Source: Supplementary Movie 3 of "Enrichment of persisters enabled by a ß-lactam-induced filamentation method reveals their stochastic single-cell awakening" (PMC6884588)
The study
The authors develop a way to enrich persisters, the rare cells in a population that withstand a lethal antibiotic without being genetically resistant. An exponential-phase culture is treated with cephalexin (50 µg/ml, 1 h), a ß-lactam that blocks division and makes susceptible cells filament, then passed over a 5 µm filter to hold back long cells. The filtrate is centrifuged and washed to remove the drug.

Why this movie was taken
It is part of the check on what the isolated cells are. E. coli (K-12 MG1655, the default strain) from the filtrate were resuspended in MgSO4 and seeded on an agarose pad with rich medium (Mueller-Hinton broth) and no antibiotic, at 37 °C. A companion movie shows isolated cells on pads with cephalexin. Single panel, greyscale transmitted light (looks like phase contrast; not stated), 60x objective, no fluorescent marker. The printed clock runs from 10 to 450 min over 45 frames, so about 10 min per frame. Scale bar 10 µm.

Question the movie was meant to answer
What do the isolated cells do over time on rich medium without antibiotic, and do they all behave alike?

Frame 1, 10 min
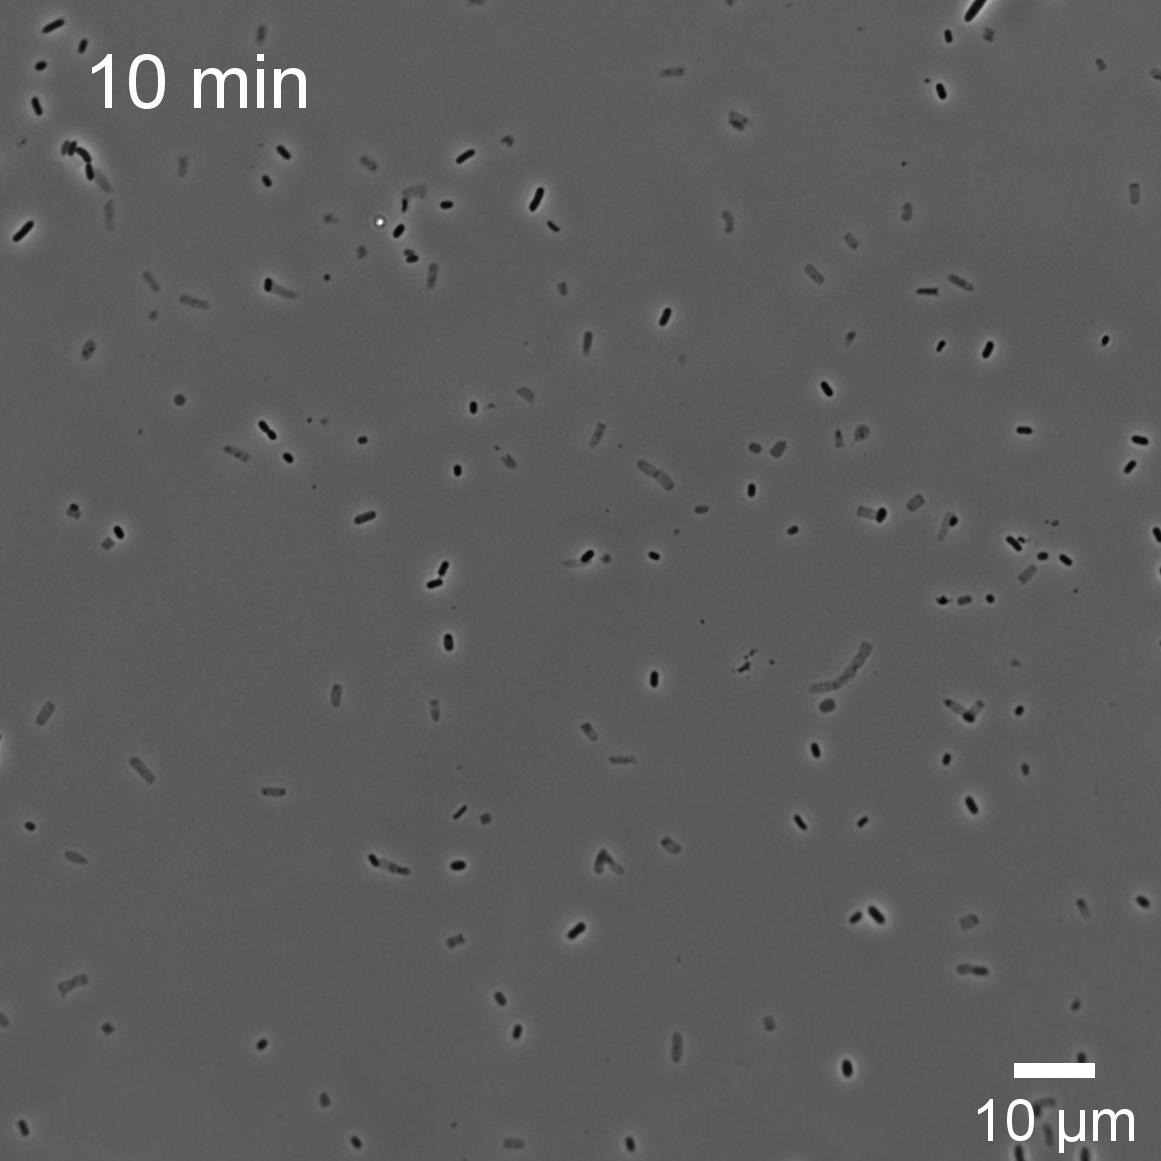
The filtrate of a cephalexin-treated E. coli culture now lies on rich, drug-free agarose, and it already holds two physical classes of cell. Growing E. coli elongates by inserting peptidoglycan along its side wall, then builds a septum with the transpeptidase PBP3 (FtsI). Cephalexin is known to inhibit PBP3 preferentially, so growing cells become filaments and many eventually lyse, while cells that are not growing escape both fates.

Filtering by length should therefore keep cells that did not elongate during treatment, along with short debris. The frame fits this: compact, dense rods, mostly about 1.5–3 µm long, have kept their cytoplasm and so stay dark, in line with an intact envelope. Among them lie many pale, flat-toned rods and fragments, probably ghosts, envelopes emptied by lysis. A few are bent or several micrometres long, as expected from broken filaments that slipped through the filter.

No cell can be judged growing from a single frame, and a dense body is not proof of life: these rods could be dormant persisters, slow growers, or dead but unlysed cells. With nutrients present and the drug washed away, the test is which rods elongate and divide, after how long a lag, and which never do.

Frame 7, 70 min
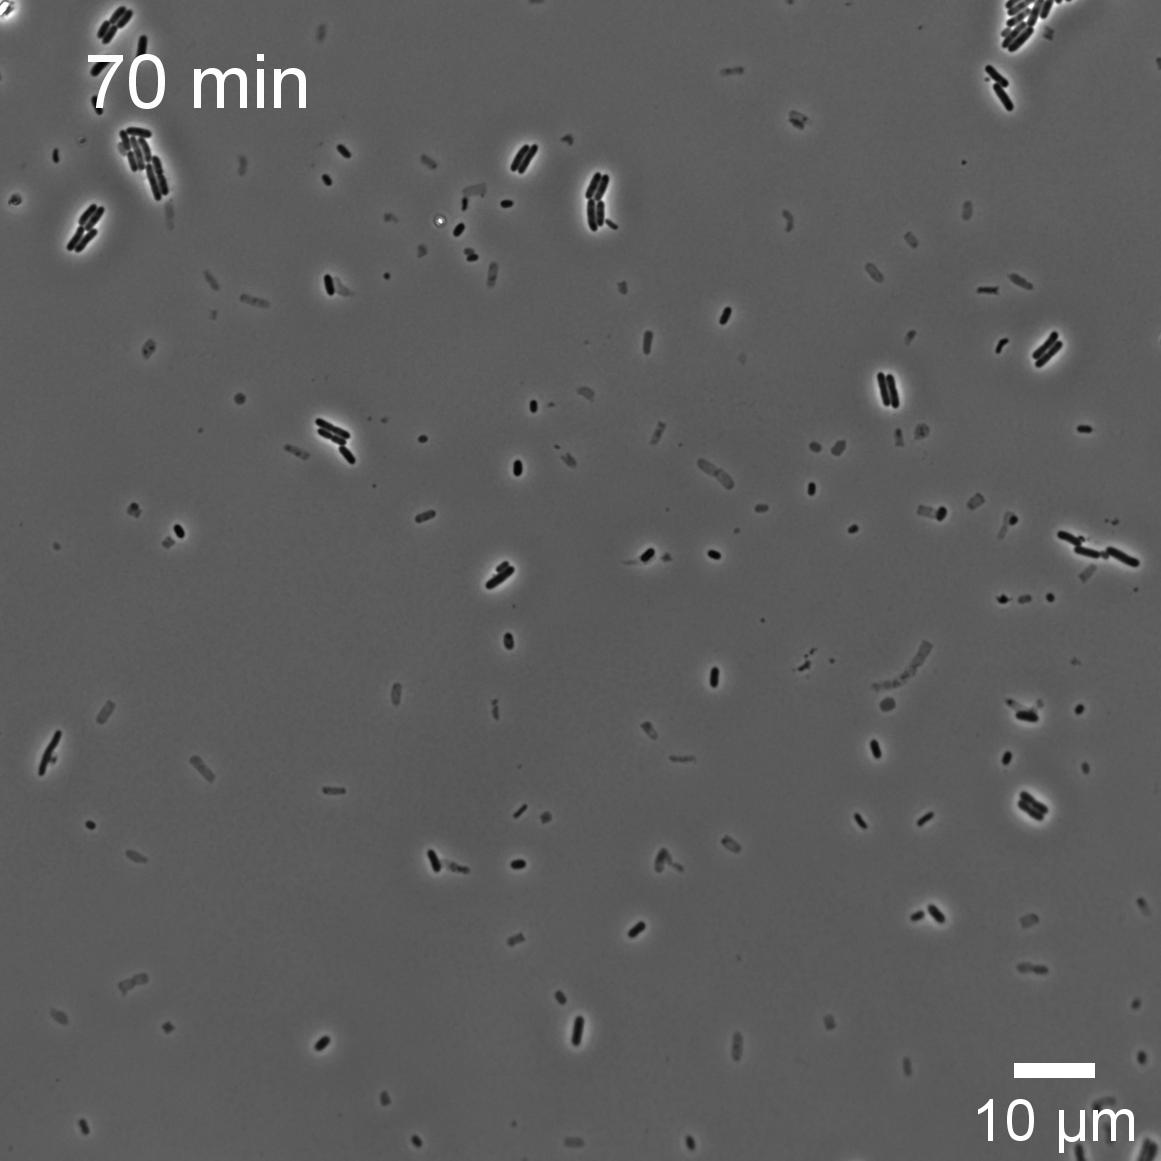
The dense rods now split into at least three behaviours. A minority began elongating within the first 20–30 minutes and now divide at full pace: rods that started near 3 µm made pairs by about 40 minutes and four cells by 60–70, a generation of roughly 25 minutes, normal for rich medium. They divide at ordinary lengths instead of filamenting, so septum synthesis, and presumably PBP3 activity, has been restored. Others woke later or grow slowly, lengthening with at most one division. Many dense rods have barely changed despite nutrients, so nutrient supply alone does not explain their arrest; they may be dormant or dead.

Some elongating rods abut ghosts, perhaps survivors whose sister compartment lysed after a septum had sealed, though chance contact is possible. A few short dense rods faded without elongating, at least one by 40 minutes as a growing neighbour reached it, probably losing cytoplasm. The pale bodies stay inert, supporting the ghost reading.

The prompt growers could be quickly reviving persisters or short, active cells that slipped through the filter; this movie cannot separate them.

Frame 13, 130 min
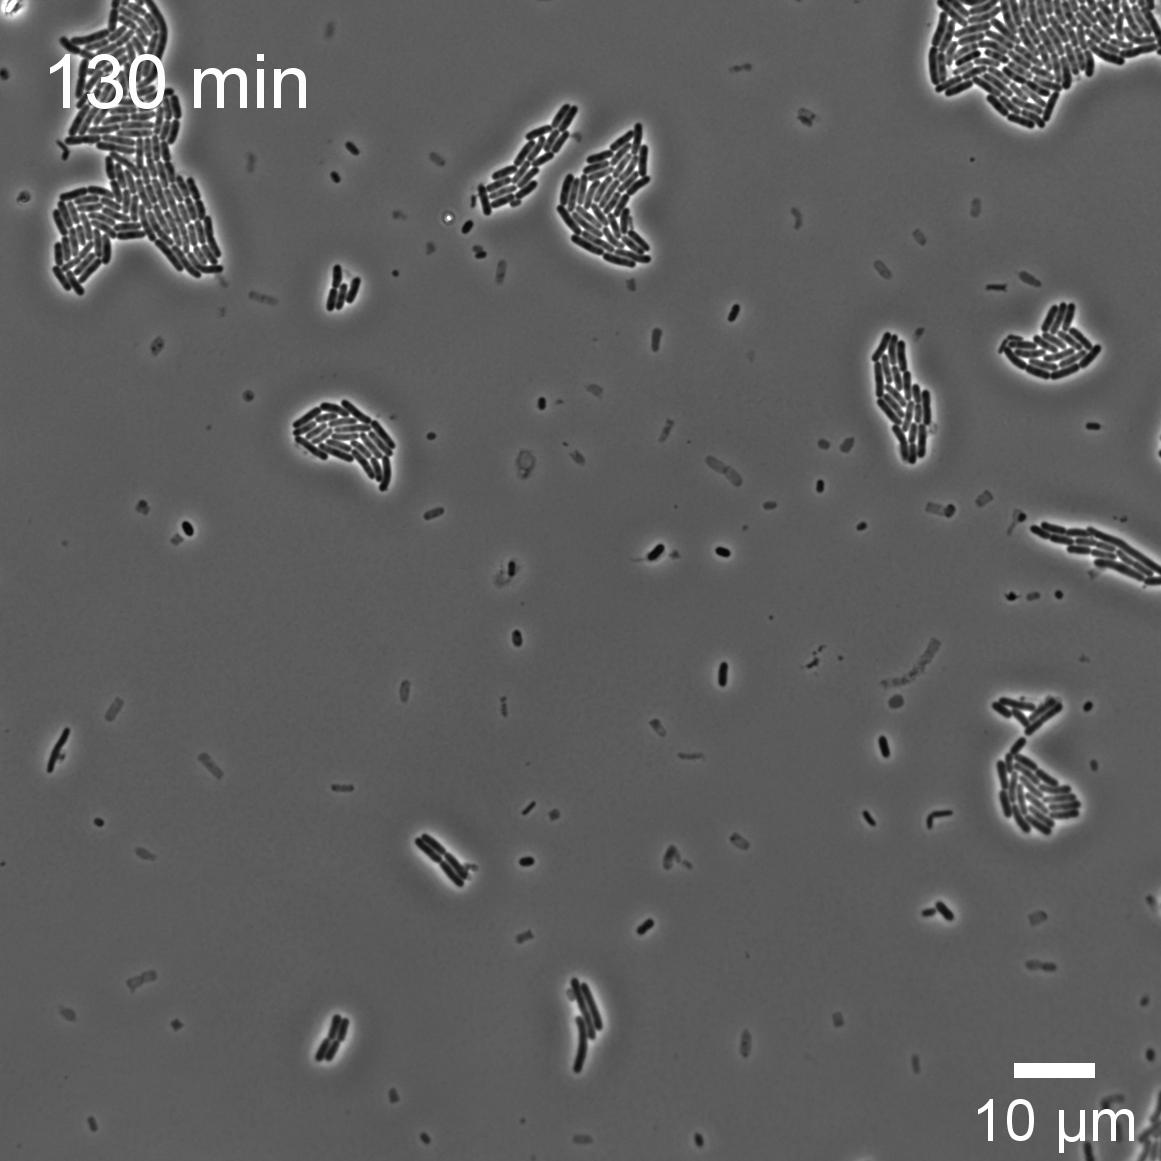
The early lineages are now in steady exponential growth, while lag, arrest and death separate the other cells. Microcolony area doubles about every 19 minutes between 70 and 130 minutes, against roughly 25 in the first hour, so pairs have become about 16–20 cells. Rods still single at 70 minutes, including two attached to ghosts, are now groups of four. They start slowly: one needs about 50 minutes to go from 1.3 to 2.1 µm, then doubles in 30. Small colonies therefore reflect both late waking and slow early growth. One late rod stretches from 1.8 to almost 9 µm before its first division, perhaps because PBP3 recovers later than side-wall synthesis.

Resumed growth does not guarantee survival. By 80 minutes the longer of two touching rods, grown to about 4 µm, had collapsed into a pale, swollen envelope, while its shorter neighbour, which had not grown, stayed dense. Another rod enlarged and thickened until 120 minutes, then emptied by 130. Cephalexin-damaged walls probably failed under turgor once growth restarted.

Several isolated rods lengthen by about 25–50% without dividing, and one thin rod bends to a right angle as it grows. Many compact rods, and one long one, remain unchanged: dormant or dead, still unresolved.

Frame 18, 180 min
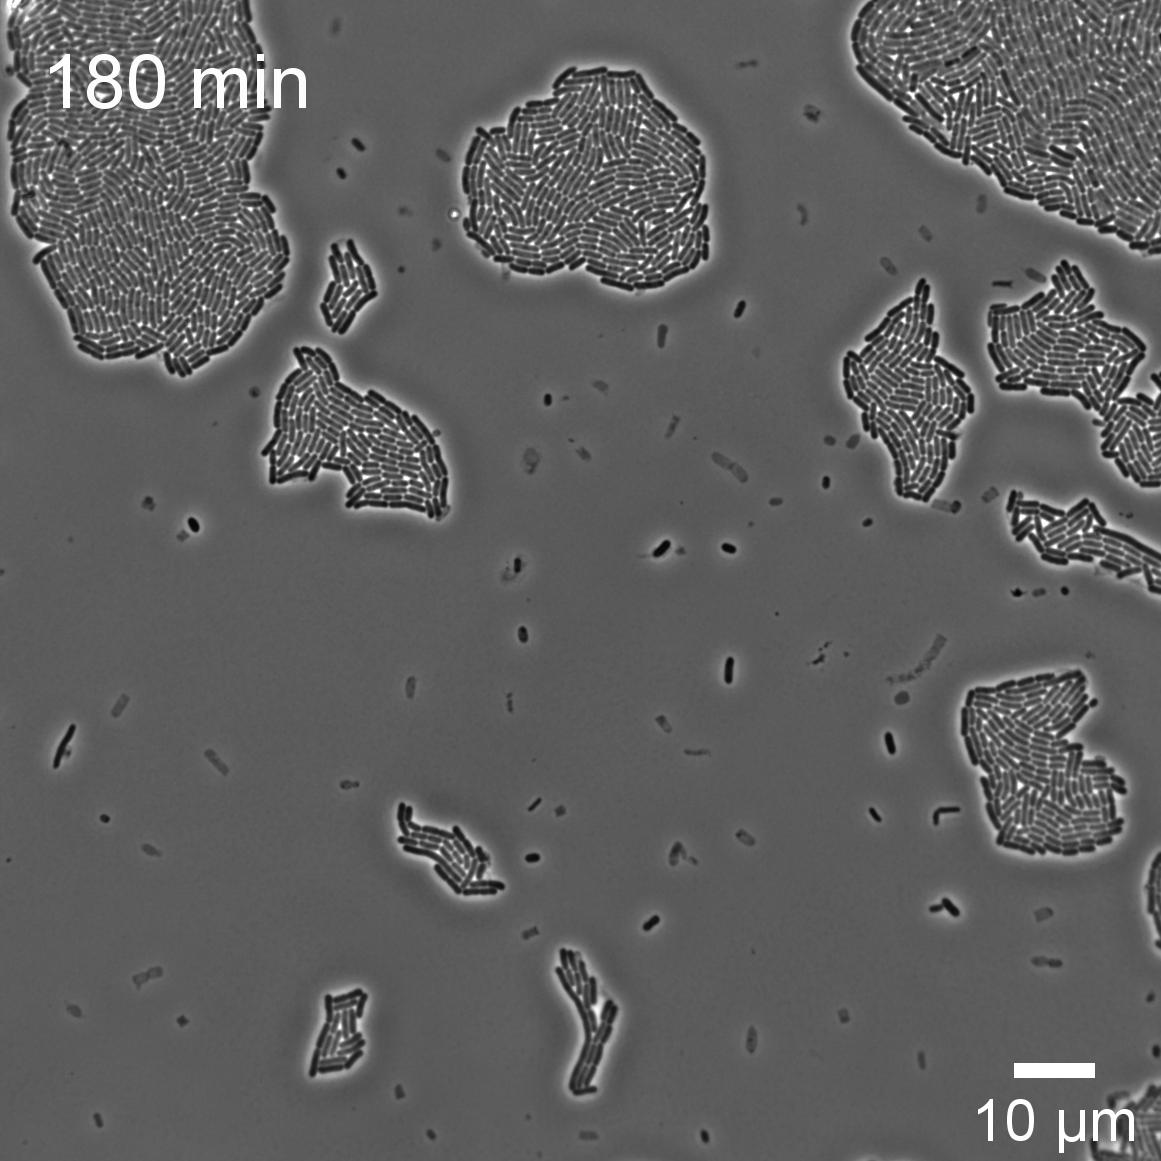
The revived lineages keep multiplying, but their mass growth is already easing while cells push on one another as they elongate. Microcolonies of roughly 20 cells reach about 100 by 180 minutes, near 20 minutes per doubling in number, yet area doubles only every 26 minutes because cells are becoming shorter. Late starters go from four cells to about 20, with area doubling in about 23–25 minutes. Once under way they grow as fast as the early lineages, so their smaller colonies reflect the delay before full growth, perhaps while ribosomes were rebuilt or walls repaired.

Elongating files slide, kink and splay, filling concave edges while largely staying a monolayer. Two neighbouring microcolonies meet near 150 minutes and merge into a compact, rounded patch by 180, so a colony here need not descend from one survivor.

I see no isolated dense rod begin growing. The rods that had been lengthening slowly now stop undivided, most between 140 and 180 minutes, at about 1.3 to 1.7 times their starting length. After ampicillin, some E. coli persisters likewise grow but never complete division (PMC10090945). Many other rods stay unchanged within tens of micrometres of dividing cells, so local nutrient exhaustion is an unlikely cause. Expanding colonies have begun to cover some silent rods, whose later fate will be lost.

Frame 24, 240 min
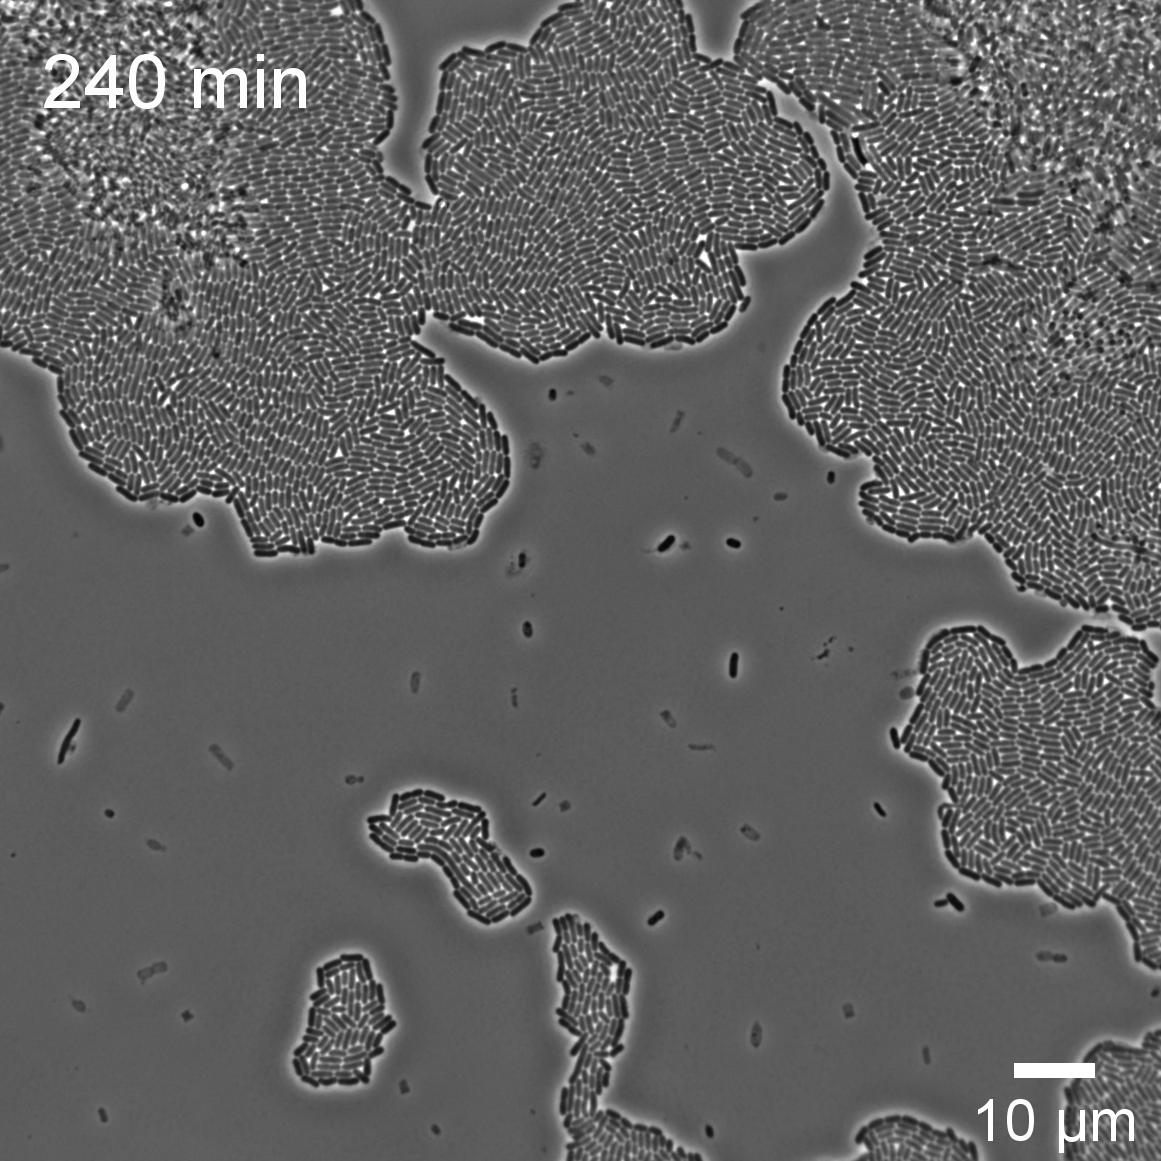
The colonies are slowing as they crowd. The upper-middle colony, still a single layer, covers only about three times more area in an hour, roughly 40 minutes per doubling against about 25 before. The small, late colonies slow about as much and their cells look shorter, so colony size alone is not the cause. Probably oxygen or preferred nutrients are falling across the pad; shorter cells are known in poorer growth.

Cells also begin stacking in the interiors of the largest colonies, from about 190–200 minutes at upper left and from about 200 at the top of the upper-right colony. Growth there presumably builds pressure faster than outward sliding relieves it, so cells buckle into a second layer, as mechanical models of E. coli microcolonies under agarose predict (PMC4208374). Neighbouring colonies fuse into continuous sheets.

Inside the upper-right colony one cell about 4 µm long turns dense between 200 and 230 minutes and does not divide while its neighbours do, so a member of a revived lineage can also fall into arrest.

No exposed silent rod elongates, and advancing fronts bury several, including the bent rod. With growth slowing, continued silence from here says less about viability than silence during the earlier, richer hours.

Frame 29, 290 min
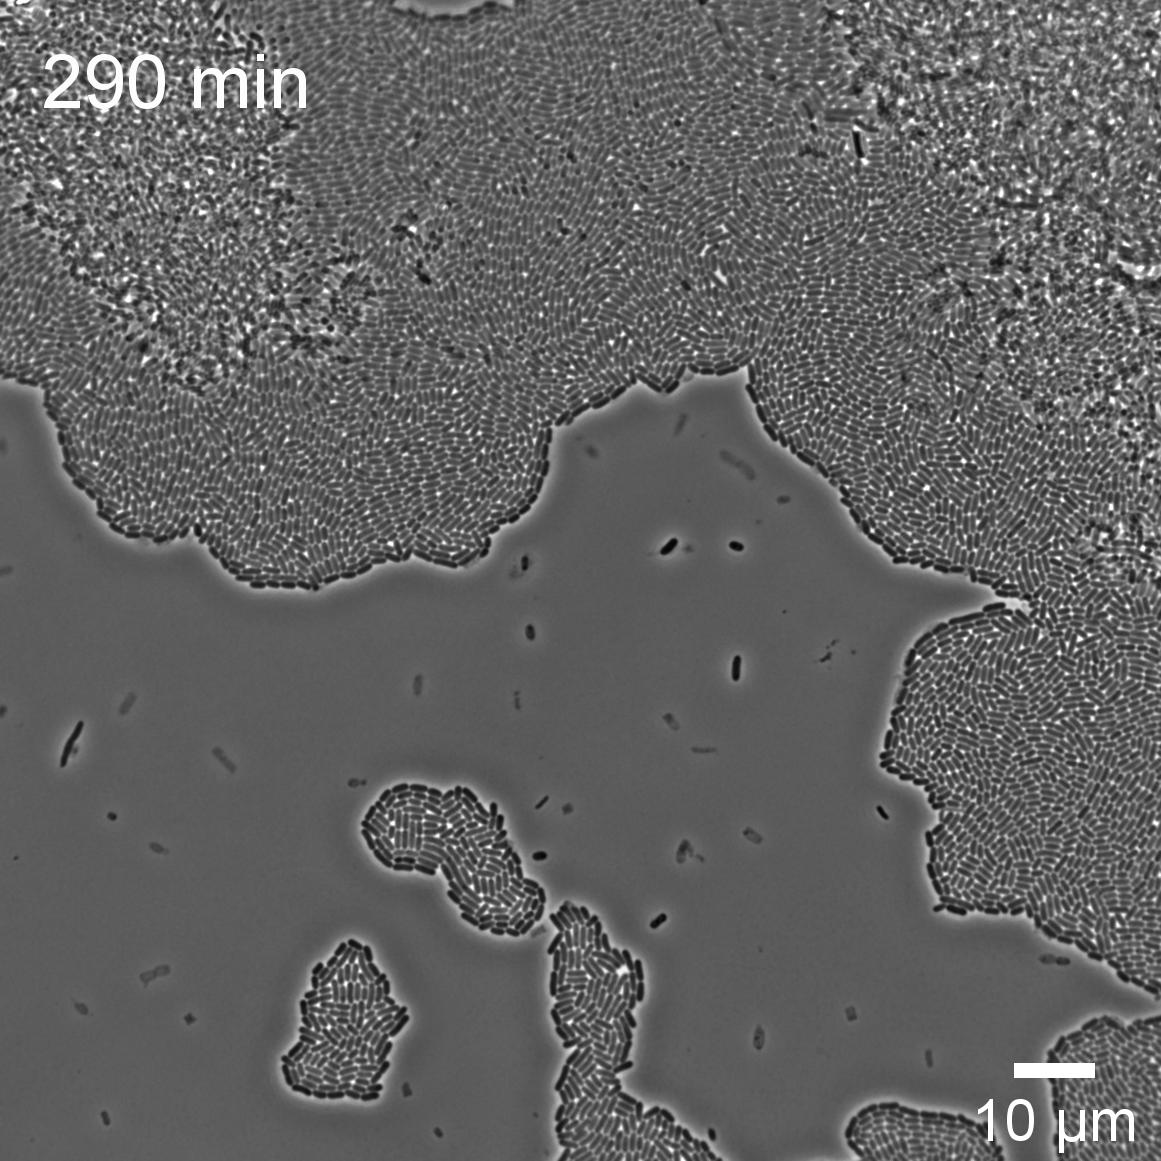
Growth is slowing much further, and the cells now look like a population leaving exponential phase. The small separate colonies cover only about 1.4 times more area in 50 minutes, an area doubling near 100 minutes against about 40 before. Cells are visibly shorter throughout the sheet, so division is outpacing elongation and cell number rises faster than area. *E. coli* is known to shrink this way as nutrients run low (PMC12706056); falling oxygen is an alternative. Slowing in small and large colonies alike still favours a pad-wide limit.

The upper colonies zip together into one sheet, while their outer front advances only about 4 µm. Stacked regions spread, and scattered cells tip or overlap ahead of them, so part of the new growth goes upward.

Advancing edges swallow several more silent rods. The cell that turned dense inside the upper-right colony remains traceable and undivided at about 3.5 µm, slightly shorter than before; it came from a growing lineage, so it is not one of the original silent rods. None of the exposed rods has lengthened in this interval either.

